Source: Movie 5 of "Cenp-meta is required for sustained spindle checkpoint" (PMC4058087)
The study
The authors film living neuroblasts in third-instar Drosophila larval brains to test what Cenp-meta, the proposed fly counterpart of vertebrate Cenp-E, does in mitosis and in the spindle assembly checkpoint, which delays anaphase while kinetochores are not correctly attached to spindle microtubules.

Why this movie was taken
It follows a checkpoint protein in a cell lacking Cenp-meta, for comparison with a wild-type cell filmed separately. The neuroblast is homozygous for the null allele cenp-metaΔ, with no drug treatment mentioned. It expresses GFP-Mad2 (called green in the legend, shown here in grey); Mad2 is a checkpoint protein that can bind unattached kinetochores. Chromosomes and microtubules have no marker of their own. Single panel; neighbouring cells are also in view. Spinning disk confocal, 100× lens, 21°C; each frame is a maximum projection of seven planes 1 µm apart, every 20 s for 10.7 min. No clock or scale bar is visible in the frames checked.

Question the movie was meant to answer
Where is GFP-Mad2 in this mutant cell, and how do its position and brightness change over the course of mitosis?

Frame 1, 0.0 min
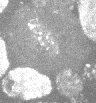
The central cell is a neural stem cell already in mitosis, with many of its kinetochores still holding GFP-Mad2. In interphase, Drosophila Mad2 is concentrated in the nucleus, as the intensely labelled nuclei of neighbouring cells show. Here the marker has spread through the cytoplasm, with no bright nucleus left, so the nuclear barrier has already opened.

From other work, a kinetochore without proper microtubule attachment recruits Mad2 and converts it into a form that helps inhibit APC/C-Cdc20, holding off anaphase. As microtubules attach, Mad2 leaves, partly carried poleward by dynein, and the brake weakens. Cenp-E-type kinesins help chromosomes reach and stay at the spindle equator; this cell has no Cenp-meta, so the movie asks whether Mad2 still loads, and whether it is ever cleared.

Discrete Mad2 spots, probably kinetochores, lie in an elongated zone through mid-cell, and a much brighter cluster sits at one end. Their uneven brightness suggests a mixture of attachment states, as in prometaphase. The cluster could be several unattached kinetochores on misplaced chromosomes, or Mad2 accumulated near a pole. The faint haze between spots may be Mad2 on the spindle, but without a microtubule or chromosome marker I cannot yet fix the spindle axis.

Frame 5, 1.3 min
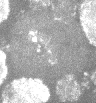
The mutant neuroblast keeps Mad2 on some kinetochores while others appear to lose it, so attachment is probably advancing unevenly and the checkpoint signal persists. Of the crowd of spots in mid-cell at the start, only a few distinct ones remain by 1.3 min, and the concentrated Mad2 there has roughly halved. The bright end cluster dims, then shows as two strong foci, and a smaller group at the opposite end is clearest at 1.0 min. Some apparent loss could be kinetochores overlapping in projection, and the cluster's brightness fluctuates too much to call it new Mad2 loading.

The spots rearrange within 20 s, beyond the drift shared with neighbouring cells, as expected for chromosomes still being pulled about. Their zone keeps its length, with no two sets moving apart, so anaphase has not visibly begun.

Faint streaks now cross this zone obliquely, perhaps Mad2 on spindle fibres. They are too weak to fix the spindle axis. In the wild-type neuroblast of this study, a similarly elongated field of Mad2 spots runs roughly along the later division axis, so the zone here may follow the spindle, with the bright cluster toward one pole.

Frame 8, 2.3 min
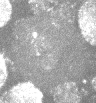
The mutant neuroblast goes on stripping Mad2 from its kinetochores, most of which have probably now gained microtubule attachments, and it does so without Cenp-meta. The group at the far end fades first, into a weak haze by 1.7 min. The mid-cell spots persist until about 2.0 min, then drop to one clear spot and a few faint ones. The bright end cluster draws together into a single compact focus, so some of its apparent loss may be kinetochores overlapping. Slight focal drift could also hide a few spots.

This focus probably marks one or a few chromosomes still lacking proper attachment. Even one such kinetochore can sustain checkpoint signalling in other cells, and no separating sets indicate anaphase here.

The oblique streaks have not persisted, while diffuse signal remains near the focus and at the opposite end, with the last mid-cell spots between. This haze may be Mad2 on the spindle, but its axis is still unresolved.

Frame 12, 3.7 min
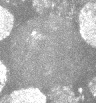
The mutant neuroblast has now cleared Mad2 from nearly all its kinetochores, but one compact focus still holds it, so checkpoint signalling probably continues from the last unattached kinetochore or small group. The final loss is quick: the mid-cell spot is still distinct at 2.7 min and gone by 3.0 min, and only faint, flickering specks follow. The focus stays bright throughout, which argues against bleaching or a general drop in focus.

At 2.7 min two patches of haze flank the mid-cell spot, one beside the focus and one at the opposite end; by 3.7 min the first fans inward from the focus. These may be Mad2 on the two spindle halves, with the mid-cell spot near the equator between them. If so, the spindle axis runs toward the focus, which lies near a pole. That would fit a chromosome stranded there without Cenp-meta: in other cells, chromosomes near a pole are the ones that depend on Cenp-E to reach the equator (PMC7475649). Mad2 carried to the pole remains possible. The focus ends slightly farther from the opposite haze, but the haze edges are too soft to call this anaphase.

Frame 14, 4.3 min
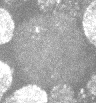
The mutant neuroblast is probably entering anaphase with its last Mad2-positive kinetochore or kinetochores still labelled, although this marker shows no chromosomes. The focus loses almost none of its Mad2 by 4.3 min. The haze beside it weakens step by step, to a little over half its strength at 3.7 min, while diffuse Mad2 starts to rise in mid-cell, where no clear spots remain. A shift of this kind, from the spindle halves to the space between them, would fit chromosomes beginning to part and opening an interzone.

The focus and the weak patch at the opposite end move farther apart in both 20 s steps, by about 15% in all, while the two ends of the cell stay in place. If these signals lie near the spindle poles, the spindle is lengthening. However, the far signal is only a faint patch that ends as a small speck, so they may not be matching structures.

If this is anaphase, the cell is dividing despite a Mad2-loaded kinetochore, suggesting a checkpoint too weak to hold it. Alternatively, the checkpoint still operates in a stretched metaphase spindle, or the focus is polar Mad2.

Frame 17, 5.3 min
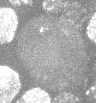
The mutant neuroblast is probably in anaphase, yet it still keeps Mad2 on its last bright focus. The focus stretches into a short, fainter-tailed streak at 4.7 min, is compact again at 5.0 min, and has a weak companion by 5.3 min. This probably reflects one or two neighbouring kinetochores turning or moving apart, possibly sisters, though Mad2-bearing material at the pole would look similar. The focus holds most of its Mad2 through these changes.

The haze that had flanked the focus has not returned. Instead, a broad, diffuse zone of Mad2 now fills mid-cell, as expected if chromosomes have moved apart and left an interzone that soluble or spindle-associated Mad2 can enter. By 5.3 min a slightly Mad2-poor patch lies between the focus and this zone; it may be the chromosome mass, which would put the focus on its poleward side, but it is barely above noise. The weak patch at the opposite end lies farther from the focus at 5.0 min, without a matching lengthening of the cell, which supports spindle elongation until the patch becomes too faint to follow. No cleavage furrow is visible, and Mad2 shows no sign of returning to a re-forming nucleus: the cell has not visibly reached telophase.

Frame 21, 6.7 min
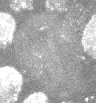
The mutant neuroblast appears to begin cytokinesis while its last focus still holds Mad2. From about 6.3 min the cell edge draws inward on one side between mid-cell and the end opposite the focus, and the notch is deeper by 6.7 min. Neighbouring cells also shift, but the cell keeps a lobe beyond the notch, as an early, one-sided furrow would.

A Mad2-poor patch is now clear just equatorward of the focus, with the diffuse mid-cell zone beyond it. Condensed chromosomes would exclude soluble Mad2, so this is probably one separated chromosome set, with the focus on its poleward side. That is where leading anaphase kinetochores would sit, though it also fits Mad2 near the pole. Anaphase has therefore probably already occurred with the focus labelled.

The focus dims at 5.7 min, partly recovers at 6.0 min, and is a fainter, short streak with roughly half its earlier Mad2 by 6.7 min. The former far-end patch is no longer distinct. Weak specks instead appear near the notch, off the spindle line, from 5.7 min, and in mid-cell at 6.7 min. They could be lagging kinetochores or other Mad2-bearing material. No Mad2-rich daughter nucleus has formed.

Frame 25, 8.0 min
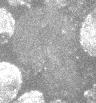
The mutant neuroblast strips most Mad2 from its long-lived focus only while it is already dividing in two. The focus is compact at 7.0 min, still distinct at 7.4 min, and only a faint smudge by 7.7 min. Neighbouring nuclei stay bright, arguing against simple bleaching, but they shift, so some focal loss is possible.

The furrow is now clear on one side, where a deep notch separates a large lobe, holding the focus, from a smaller one at the opposite end. By 8.0 min the other edge starts to draw in too. The asymmetry fits a neuroblast budding off a ganglion mother cell. The Mad2-poor patch beside the focus is at its darkest at 7.0 min and persists, as expected for a compact chromosome set before its nucleus reopens to import.

A loose line of weak specks near the notch is clearest at 7.0 min and then fades; trailing kinetochores and Mad2 on spindle material look alike here. A separate small spot to the side also remains at 8.0 min, but it has been there almost since the start, off the spindle line, so it is not residue of the focus. Since the furrow formed first, loss of Mad2 from the focus looks like a consequence of mitotic exit rather than its trigger.

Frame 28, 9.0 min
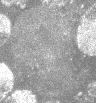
The mutant neuroblast is deepening its cleavage furrow and has removed nearly all concentrated Mad2 from its former focus, so little kinetochore-based checkpoint signal remains. A weak spot reappears near the focus's last position at 8.7 min and is gone by 9.0 min. Such brief returns could be residual Mad2 on kinetochores or polar material, or spots passing through focus; they are too short to show renewed loading.

The cell edge now draws in on both sides, pinching a large lobe from a smaller one. The diffuse Mad2 of mid-cell narrows toward the neck between them, as if held on, or squeezed with, the central spindle between the separated chromosome sets. The Mad2-poor patch in the large lobe remains, with faint specks along its poleward rim at times, so this chromosome set has not yet begun importing Mad2.

The long-lived spot to the side changes brightness but stays in place outside this patch. Scattered specks near the cell edge change position between frames and cannot be followed as kinetochores. With the furrow already advanced, the loss of Mad2 belongs to mitotic exit; it no longer tells when the checkpoint was silenced.

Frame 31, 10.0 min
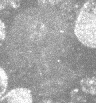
The mutant neuroblast is leaving mitosis, with Mad2 beginning to gather around at least one set of chromosomes as a nucleus re-forms. A few weak specks appear in the half of the cell that held the old focus by 9.4 min, the patch there rises above the cytoplasm at 9.7 min, and at 10.0 min a rounded, grainy patch of Mad2 is clear. It forms where the Mad2-poor patch had been, which supports reading that patch as a chromosome set. Its size and texture fit early nuclear import better than kinetochore loading, but it is still far dimmer than neighbouring nuclei. A fainter patch in the smaller lobe could be the second daughter nucleus.

The furrow has cut in deeply from both sides. The central haze has drawn into a narrow bar running through the neck between the two lobes, probably Mad2 on the bundled central spindle; whether the neck has closed cannot be seen.

The long-lived spot to the side sharpens by 9.4 min and persists outside the rounded patch; another bright speck appears only at 10.0 min. If these patches are nuclei, anaphase has already happened, well before the furrow and most likely while the focus was bright.

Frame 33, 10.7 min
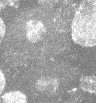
The mutant neuroblast has exited mitosis and is building two daughter nuclei, each now importing Mad2. The nucleus in the half that held the old focus becomes distinct by 10.4 min and is bright, compact and lobed by 10.7 min, as expected when an envelope closes around still-clumped chromosomes. The nucleus in the smaller lobe follows more weakly, with a soft outline at 10.4 min and a clearer one at 10.7 min. It is probably that of the ganglion mother cell: in the wild-type neuroblast of this study the smaller daughter's nucleus also refills later. A deep furrow now separates the lobes, with a faint Mad2 bar still in the neck.

Two separated nuclei settle that anaphase occurred, and place the old focus toward one pole. The furrow appeared about 3.5 min before import, much as in the wild-type cell, so exit proceeded on a normal schedule once begun. Anaphase must precede that furrow, and the changing haze puts it near 4 to 5 min, when the focus still held Mad2. If the focus was a kinetochore, its checkpoint signal was too weak to prevent exit. Faint specks outside the nuclei could be stray kinetochores or other Mad2-bearing material; without a chromosome marker, missegregation remains unproven.

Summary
Kinetochores without proper microtubule attachment recruit Mad2, which helps inhibit APC/C-Cdc20 and delay anaphase; attachment normally removes Mad2 and lifts that brake. This neuroblast lacks Cenp-meta yet starts the movie in mitosis with GFP-Mad2 on many probable kinetochores, including a bright cluster at one end (0.0 min). Most mid-cell spots disappear by 2.3 to 3.0 min, probably as chromosomes attach. One focus stays bright, with Mad2 haze beside it that fits a spindle half, placing the focus toward a pole. From 3.7 to 5.0 min that haze fades, diffuse Mad2 spreads through mid-cell, and the focus and a faint far-end patch move apart: probably anaphase. By 6 min a Mad2-poor patch, probably a chromosome set, lies just equatorward of the focus, and a furrow starts at about 6.3 min. The focus is still distinct at 7.4 min, a smudge by 7.7 min and nearly gone by 9.0 min. The furrow deepens around a narrow Mad2 bar, and two unequal nuclei take up Mad2 from about 10 min. The cell therefore separated its chromosomes and left mitosis. Anaphase onset was not seen directly, but about 4 to 5 min is most likely, while the focus still held Mad2.

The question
The movie answers where Mad2 is and how it changes clearly. Mad2 loads onto probable kinetochores without Cenp-meta (0.0 min), leaves most of them by about 3 min, persists in one off-centre focus through furrow onset (3.7 to 7.4 min), is nearly gone by 9.0 min, then enters two daughter nuclei (10.7 min). The study's wild-type cell differs: its spots are gone by about 8.5 min of its own movie, roughly 2 min before its furrow, and no lasting focus remains. A second mutant cell also keeps one off-centre focus for minutes after its other spots clear. The movie answers only partly what this means for the checkpoint. Without chromosome or microtubule markers, I cannot prove that the focus is an unattached kinetochore. Exit despite Mad2 is well supported; a checkpoint too weak to hold the cell is my favoured cause. So few cells cannot show how often it happens.

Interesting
1. The focus keeps Mad2 past probable anaphase and about a minute into furrowing, then fades. Lingering Mad2 could mean a signal too weak to restrain APC/C, or a kinetochore losing Mad2 only as exit proceeds. Earlier work links loss of Cenp-E or Cenp-meta to misaligned chromosomes and a robust arrest (PMC7475649), so this cell's exit is notable. Moderate to high confidence in the order of events, moderate in the cause; film Mad2 with histone and cyclin B reporters, and compare with colchicine-treated mutants.

2. The lasting focus descends from a cluster already brightest at the start, and ends on the poleward side of the larger daughter's probable chromosomes. It could be unaligned chromosomes that all go to that daughter, producing aneuploidy, or Mad2 carried to the pole. Low to moderate confidence; add kinetochore and centrosome markers, then count chromosomes in daughters by FISH.

3. The two nuclei regain Mad2 unequally at 10.7 min, the smaller lobe's later and more weakly. The wild-type cell shows the same order, so this probably reflects the ganglion mother cell rather than the mutation or unequal chromosome content. Moderate confidence; compare more cells using full z-stacks, a nuclear envelope marker and an independent import reporter.

